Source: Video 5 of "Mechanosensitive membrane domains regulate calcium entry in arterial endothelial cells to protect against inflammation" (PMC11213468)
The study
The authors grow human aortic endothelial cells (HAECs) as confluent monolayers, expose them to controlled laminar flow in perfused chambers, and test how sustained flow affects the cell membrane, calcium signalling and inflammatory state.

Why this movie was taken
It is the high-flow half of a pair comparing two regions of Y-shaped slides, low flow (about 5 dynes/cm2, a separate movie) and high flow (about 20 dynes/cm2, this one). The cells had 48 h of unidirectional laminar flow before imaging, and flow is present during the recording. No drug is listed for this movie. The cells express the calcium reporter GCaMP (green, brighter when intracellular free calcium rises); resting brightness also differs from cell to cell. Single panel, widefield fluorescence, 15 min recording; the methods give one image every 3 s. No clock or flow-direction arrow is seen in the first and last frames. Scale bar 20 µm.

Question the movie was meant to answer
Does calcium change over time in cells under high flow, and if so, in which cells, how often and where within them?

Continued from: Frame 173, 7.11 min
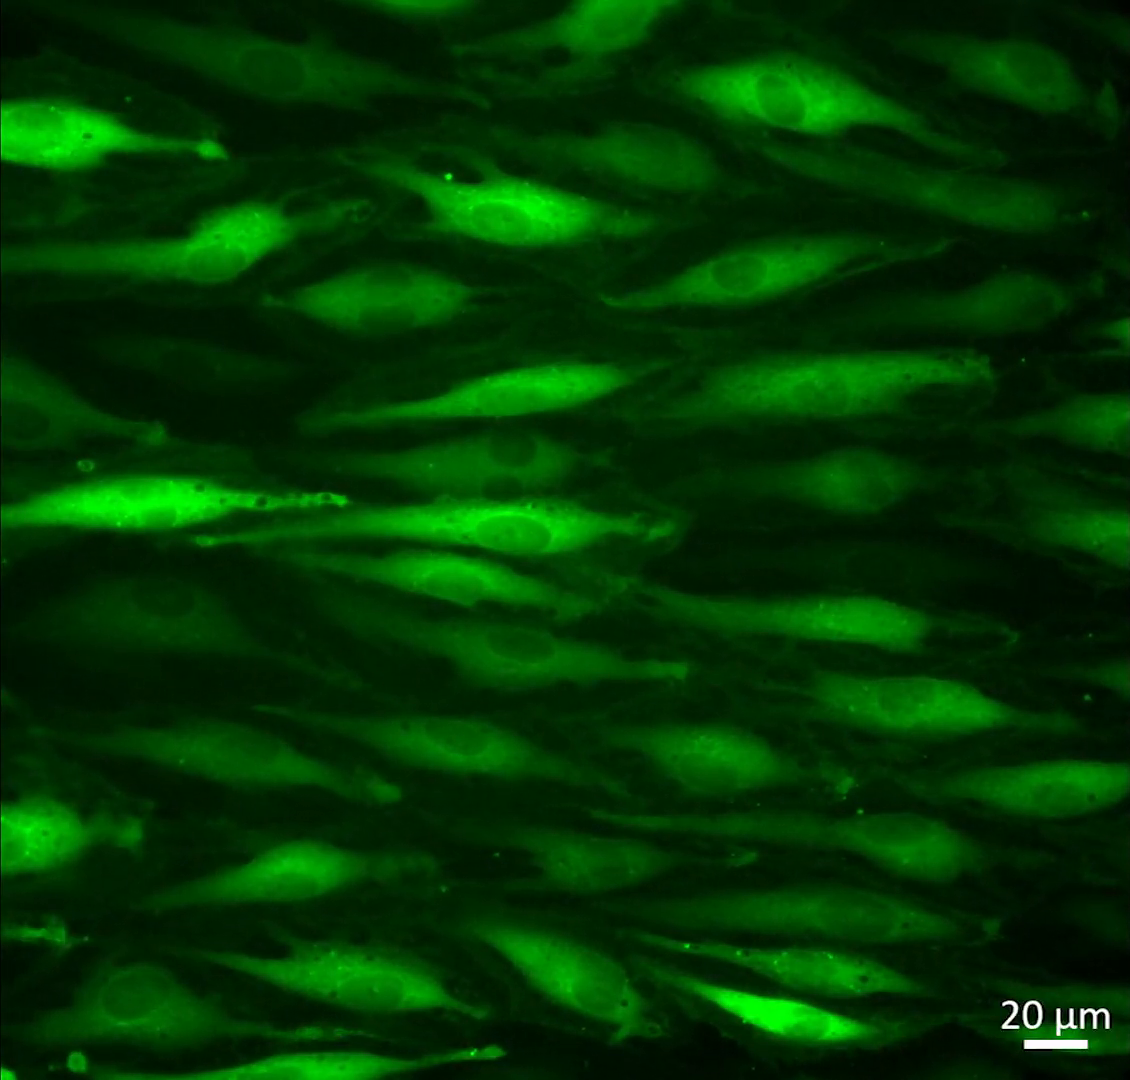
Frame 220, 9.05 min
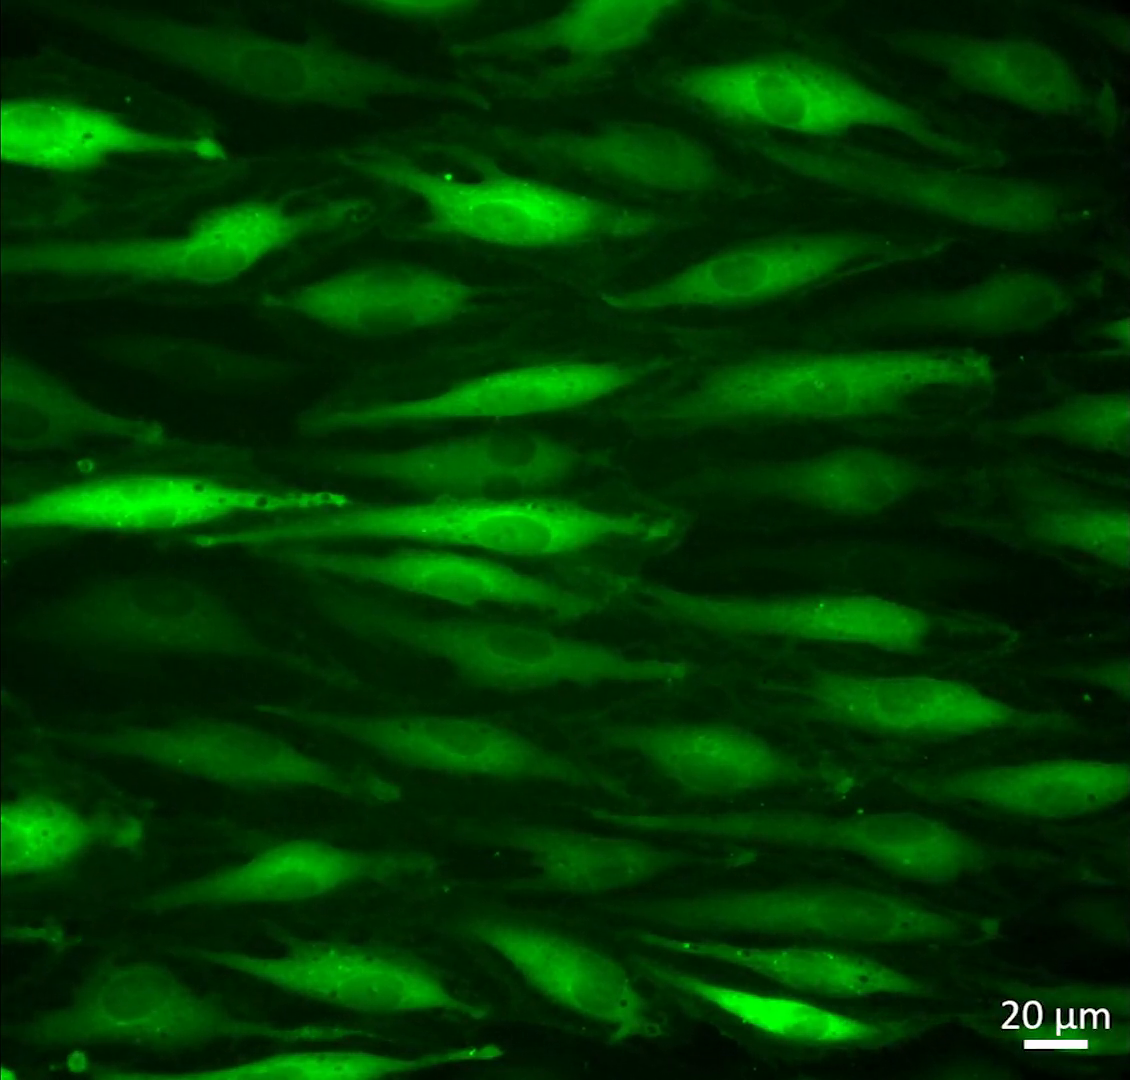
Calcium keeps firing at separate cell ends, with only a short lull near 8 min. The ragged process at the lower-left edge stays bright at 7.19 and is at rest by 7.44, so its pulse lasted at least 15 s and less than about 45 s. The large-nucleus cell's process rises again at 7.19. At 7.44 the tapered tip of the dim upper-left cell brightens by about 65%, at the site that rose weakly at 3.47, then is dark by 7.69.

After about half a minute without a clear pulse, at 8.43 the lower-left spindle cell's right-facing tip flares, nearly 60% above rest, and the right-edge streak fires too. By 8.68 that tip is quiet and the same cell's opposite, left-edge process is raised by about 40%, repeating the swap of ends seen near 1.24 to 1.49 and 4.46 to 4.71. The body between shows no rise. The process beside the large-nucleus cell also brightens at 8.43 to 8.68, and the broad upper-right cell's ragged end rises modestly by 8.93.

Cell bodies hold baseline throughout. Reuse at fixed ends and local clearance by pumps and buffers therefore continue.

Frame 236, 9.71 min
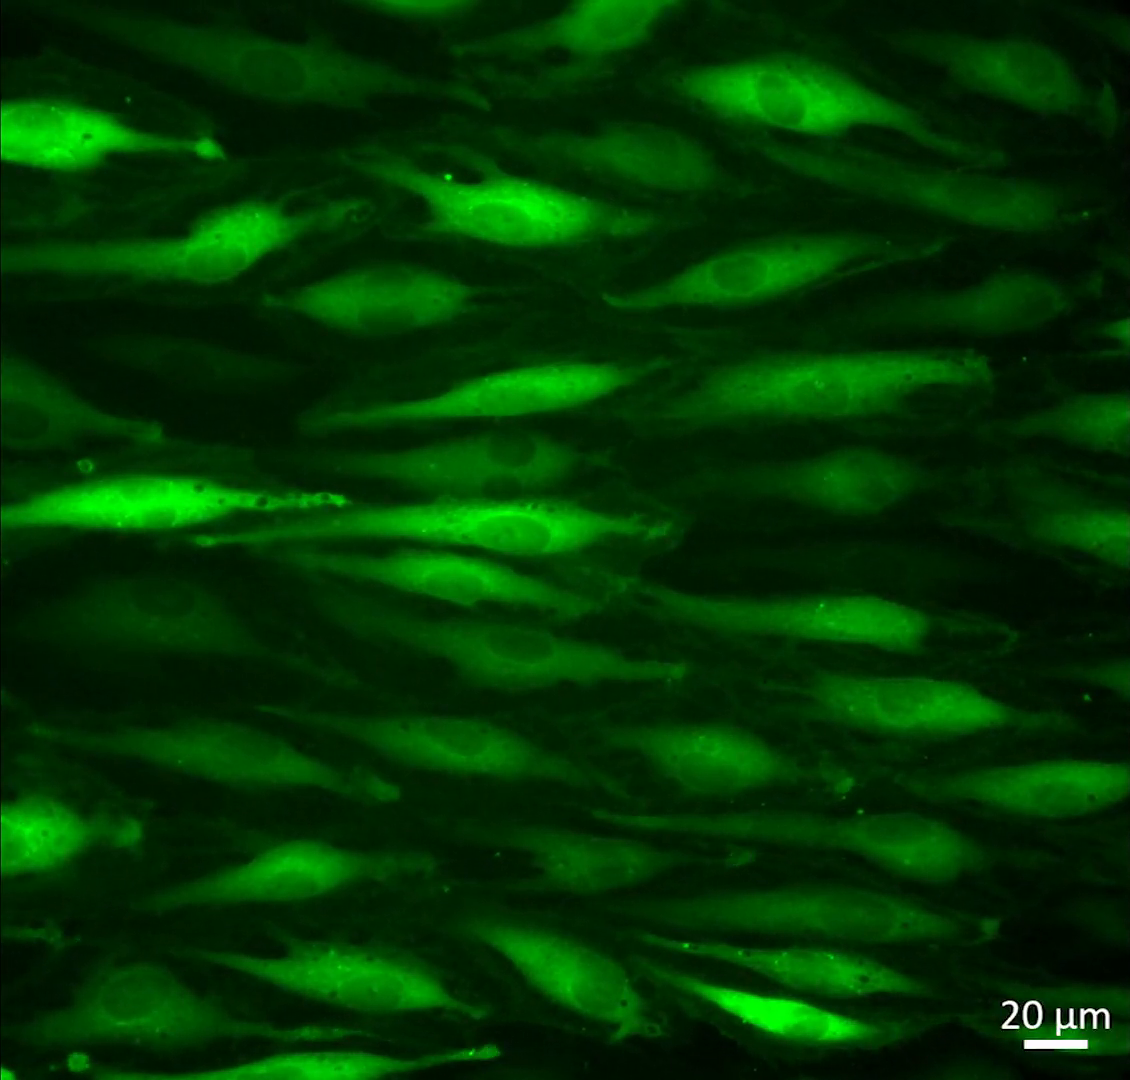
Calcium signalling continues at separate cell ends, while cell bodies stay at rest. At 9.17 min the small tip of a dim cell in the lower middle rises about 40%, alongside the tapered end of a bright cell at upper right and the bright mid-field cell's ragged end. All three fall back by 9.42. The tip of the long cell along the bottom edge then flares strongly, nearly doubling in brightness over about its last 17 µm, and is dark again by 9.67. In each case the cytoplasm around the nucleus does not follow, as expected if a small local entry or release is cleared by pumps and buffers before it can spread.

From 9.42 through 9.71 the lower-left spindle cell's left-edge process is raised by about a quarter, a weak reopening of its opposite-end source. The broad upper-right cell's ragged end has returned to rest, and most neighbours hold baseline. Each pulse again fits within one or two 15 s refreshes, so signalling past nine minutes is as brief and as local as at the start.

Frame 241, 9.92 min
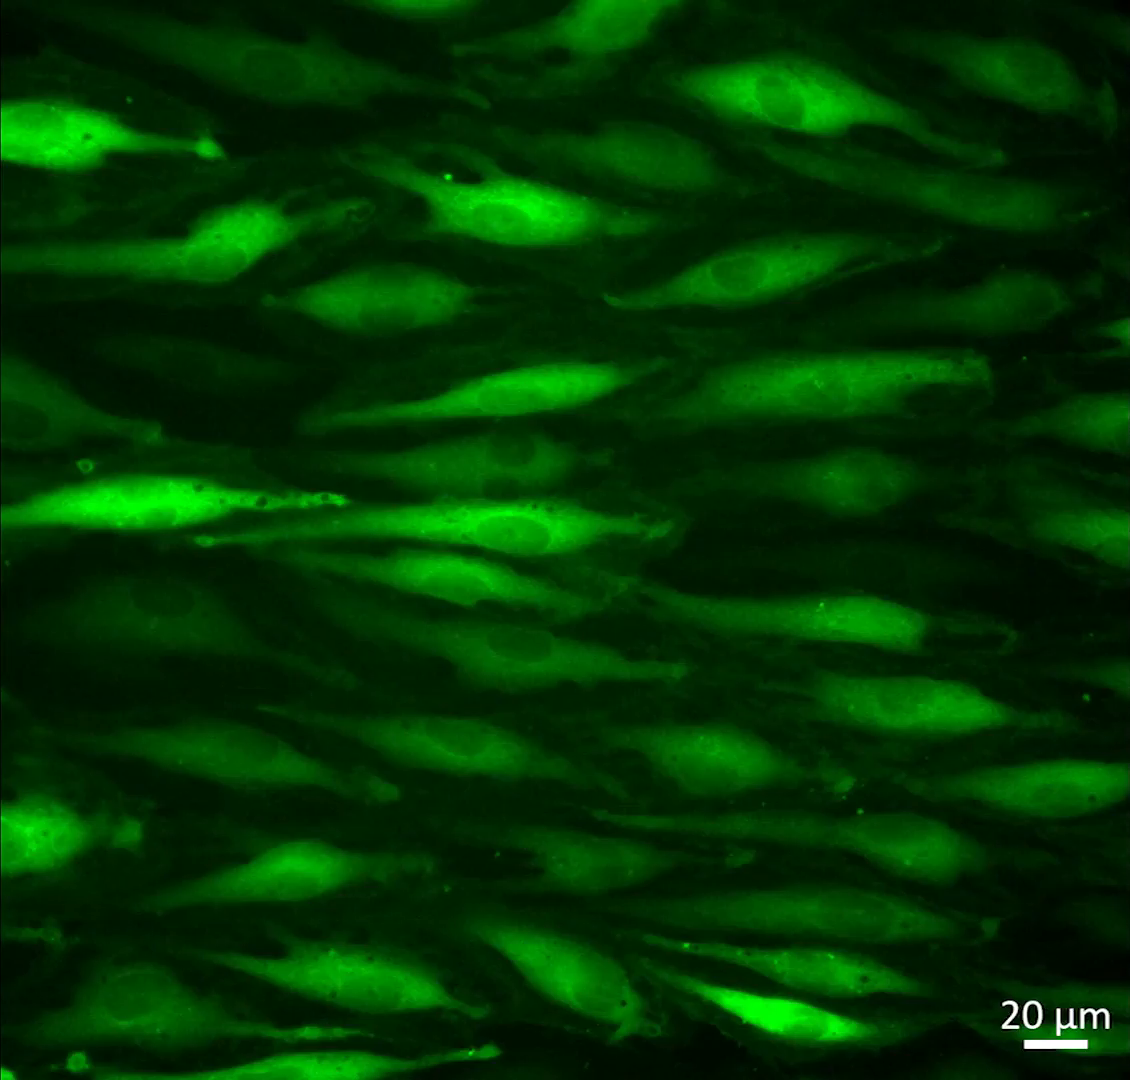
One cell end closes its calcium source as another opens, and cell bodies stay near rest. The lower-left spindle cell's left-edge process, about 30% above rest at 9.71 min, is back at baseline by 9.92, while the cell body and its opposite tip barely change. The fall is far larger than the drop of about 1% that the whole field shows at this moment, so it is probably a real closure: a weak, brief opening that pumps and buffers cleared without engaging the rest of the cell.

At the same refresh the process beside the large-nucleus cell at lower left brightens by about 30% along its length, and the tapered end of a bright cell at upper right rises by about a quarter. The first is the hotspot that has fired repeatedly. This is one of its weaker pulses, but it is clear because the rest of the field became slightly dimmer. Neither body follows, so the cells still show no shift toward whole-cell signalling.

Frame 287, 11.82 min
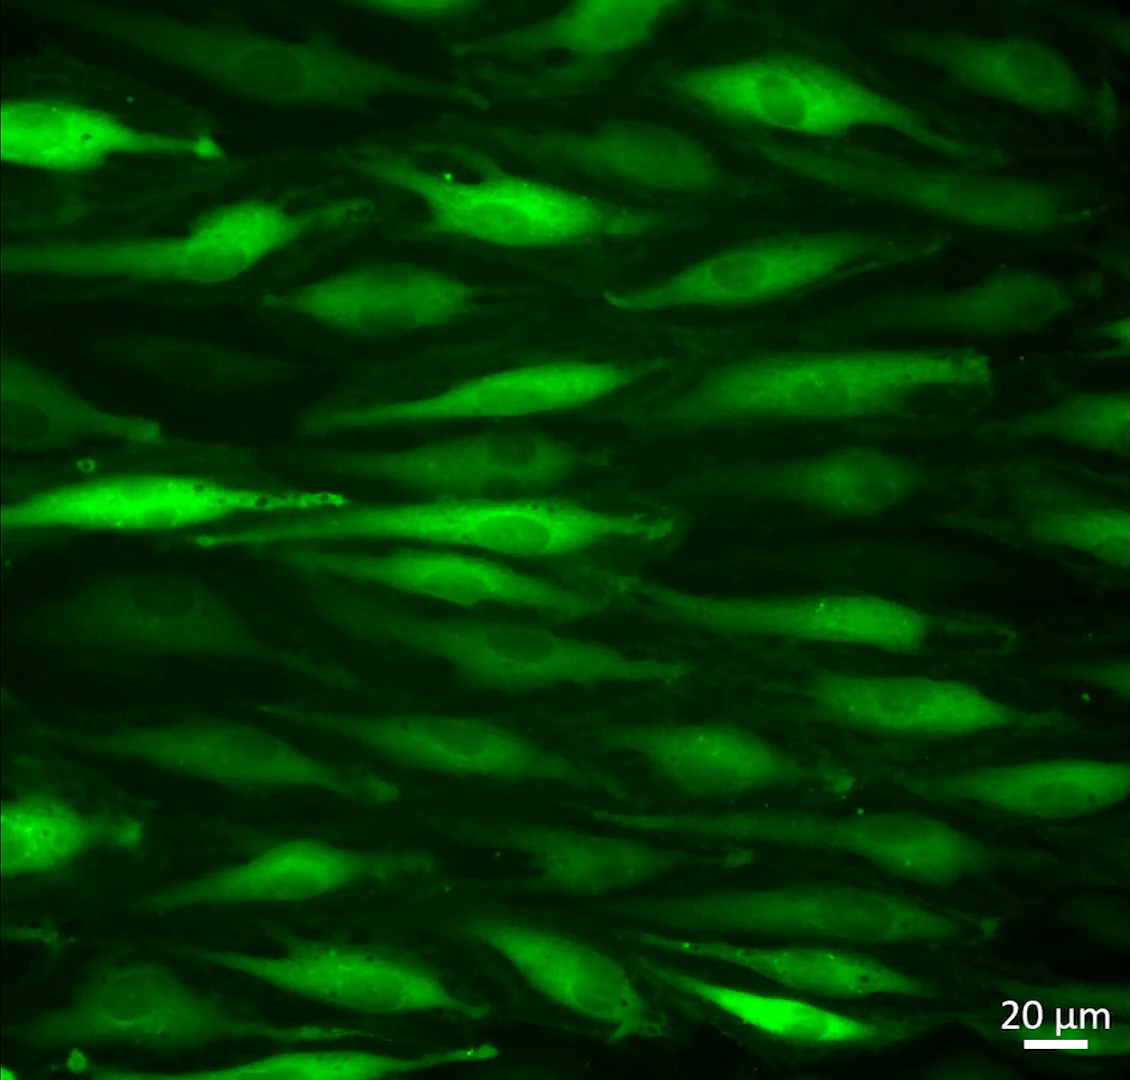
Several cell ends open strong local calcium sources in turn, so cells under high flow still fire vigorously after eleven minutes. At 10.66 min the lower-left spindle cell's right-facing tip brightens by about 75% over roughly the last 25 µm, falls to less than half of that by 10.91, and is at rest by 11.16. It is the end that fired at 1.49, 3.22, 4.46 and 8.43, a well-used hotspot, and its body and nuclear region stay unchanged. As it fades, a small tip beyond the brightest cell near the lower edge lights up, and at 11.16 the tapered end of the bright cell at upper right follows.

At 11.40 the thin process beside the large-nucleus cell flares along more than 30 µm of its length, close to three times its resting brightness and its strongest pulse here, and is dark again by 11.65. Its repeated firing at one fixed place suggests anchored channels or release machinery that recovers between openings. The cell body again holds baseline, probably because pumps and buffers clear calcium before it spreads.

These ends face the favoured direction, but they fire at different times with quiet cells between, so independent sources remain likeliest.

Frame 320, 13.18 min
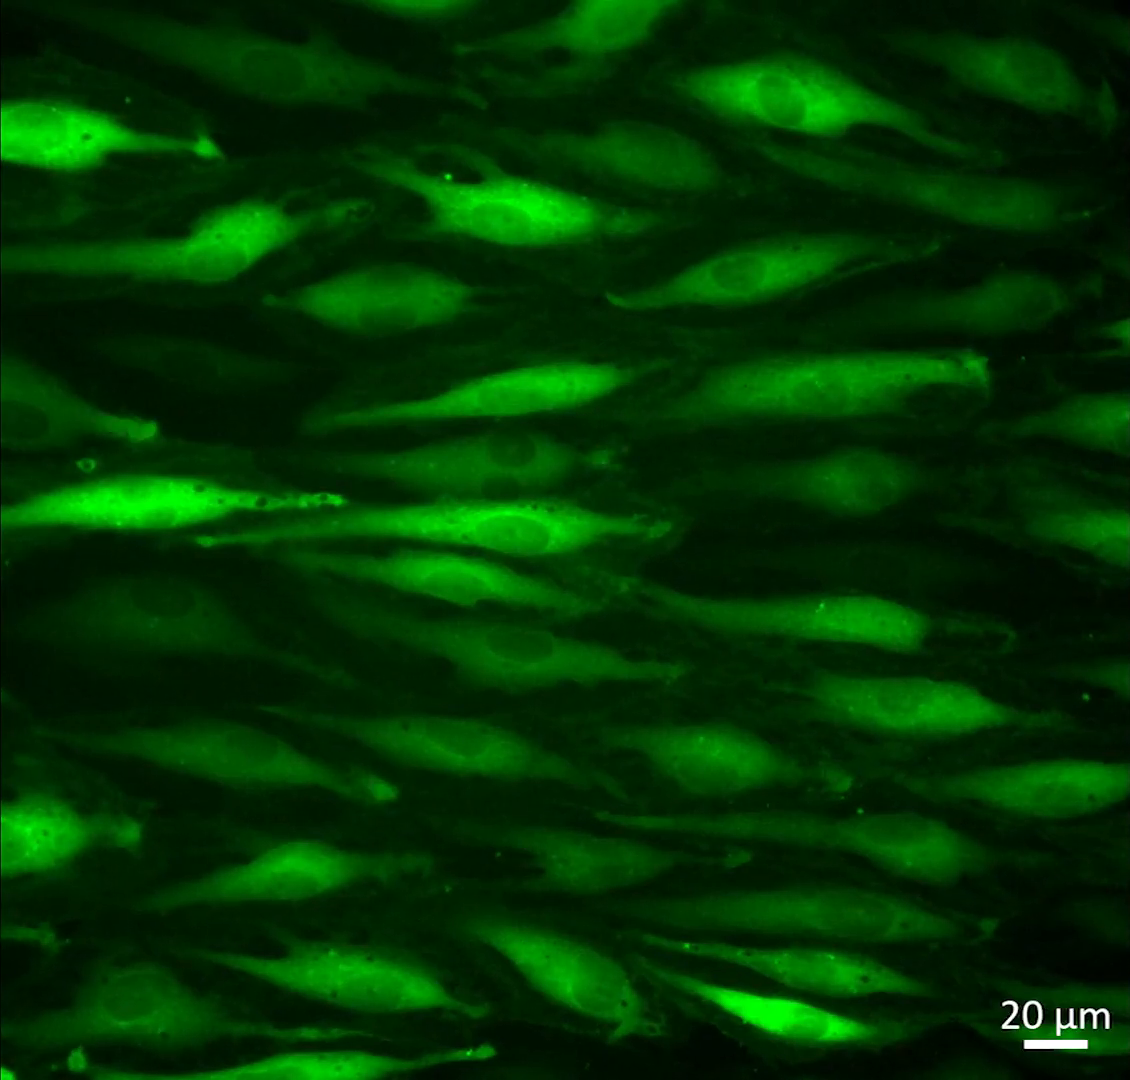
Several cell ends raise calcium together by 13.18 min, so signalling under high flow remains active late in the recording. In the refresh that starts at 13.14, the dim left-edge cell's blunt tip rises about 70%, the lower-left spindle cell's right-facing tip about 35%, and the upper-right broad cell's ragged end and the small patch on a dim cell just above the bright mid-field cell each about 50%. All four sites have fired before, and all face the favoured direction. Their bodies hold baseline, except for a rise of a few percent in the left-edge cell that could be scattered light. This supports anchored, polarised channels or release machinery. A small focus shift is unlikely because other fine tips do not brighten and image sharpness is unchanged.

Earlier, a tip near the right edge flared strongly at 11.90, the spindle cell's opposite, left-edge process fired at 12.40 and was dark by 12.64, again without any visible rise crossing the body, and the lower-left edge process rose about 40% at 12.64.

The shared onset could reflect a small flow fluctuation, but one picture every 15 s cannot establish true synchrony. Quiet neighbours argue against a spreading wave.

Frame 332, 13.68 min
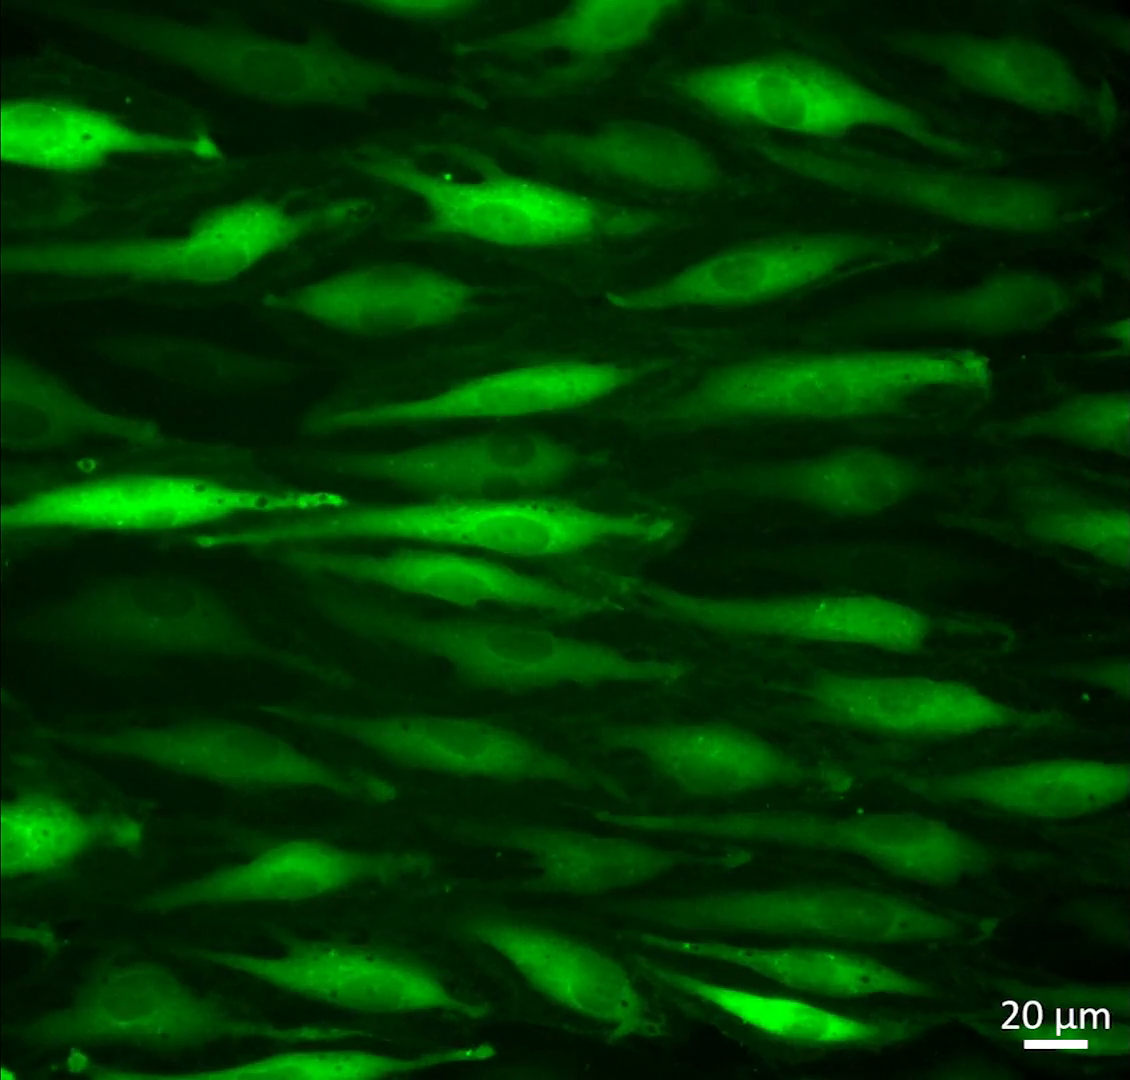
All four cell ends that rose together shut their calcium sources by 13.39 min. The left-edge cell's blunt tip, the lower-left spindle cell's right-facing tip and the patch on the dim cell above the bright mid-field cell fall close to rest and stay low through 13.68. Their bodies stay near rest, so pumps, buffers and diffusion probably cleared each small volume once entry or release stopped.

The upper-right broad cell behaves differently: its ragged end returns fully to rest at 13.39, then fires again by 13.64 at the same strength, about 50% above baseline. Its source can therefore close and reopen within half a minute, with no long recovery needed. Meanwhile other ends take over at 13.39: a tip in the lower right half more than doubles in brightness for one refresh, the bright left cell's beaded process rises, and the spindle cell's left-edge process rises weakly just as its opposite tip goes quiet. The bright mid-field cell's ragged end is also modestly raised.

These different endings suggest that each site controls its own opening time, even if a shared stimulus triggered the onset.

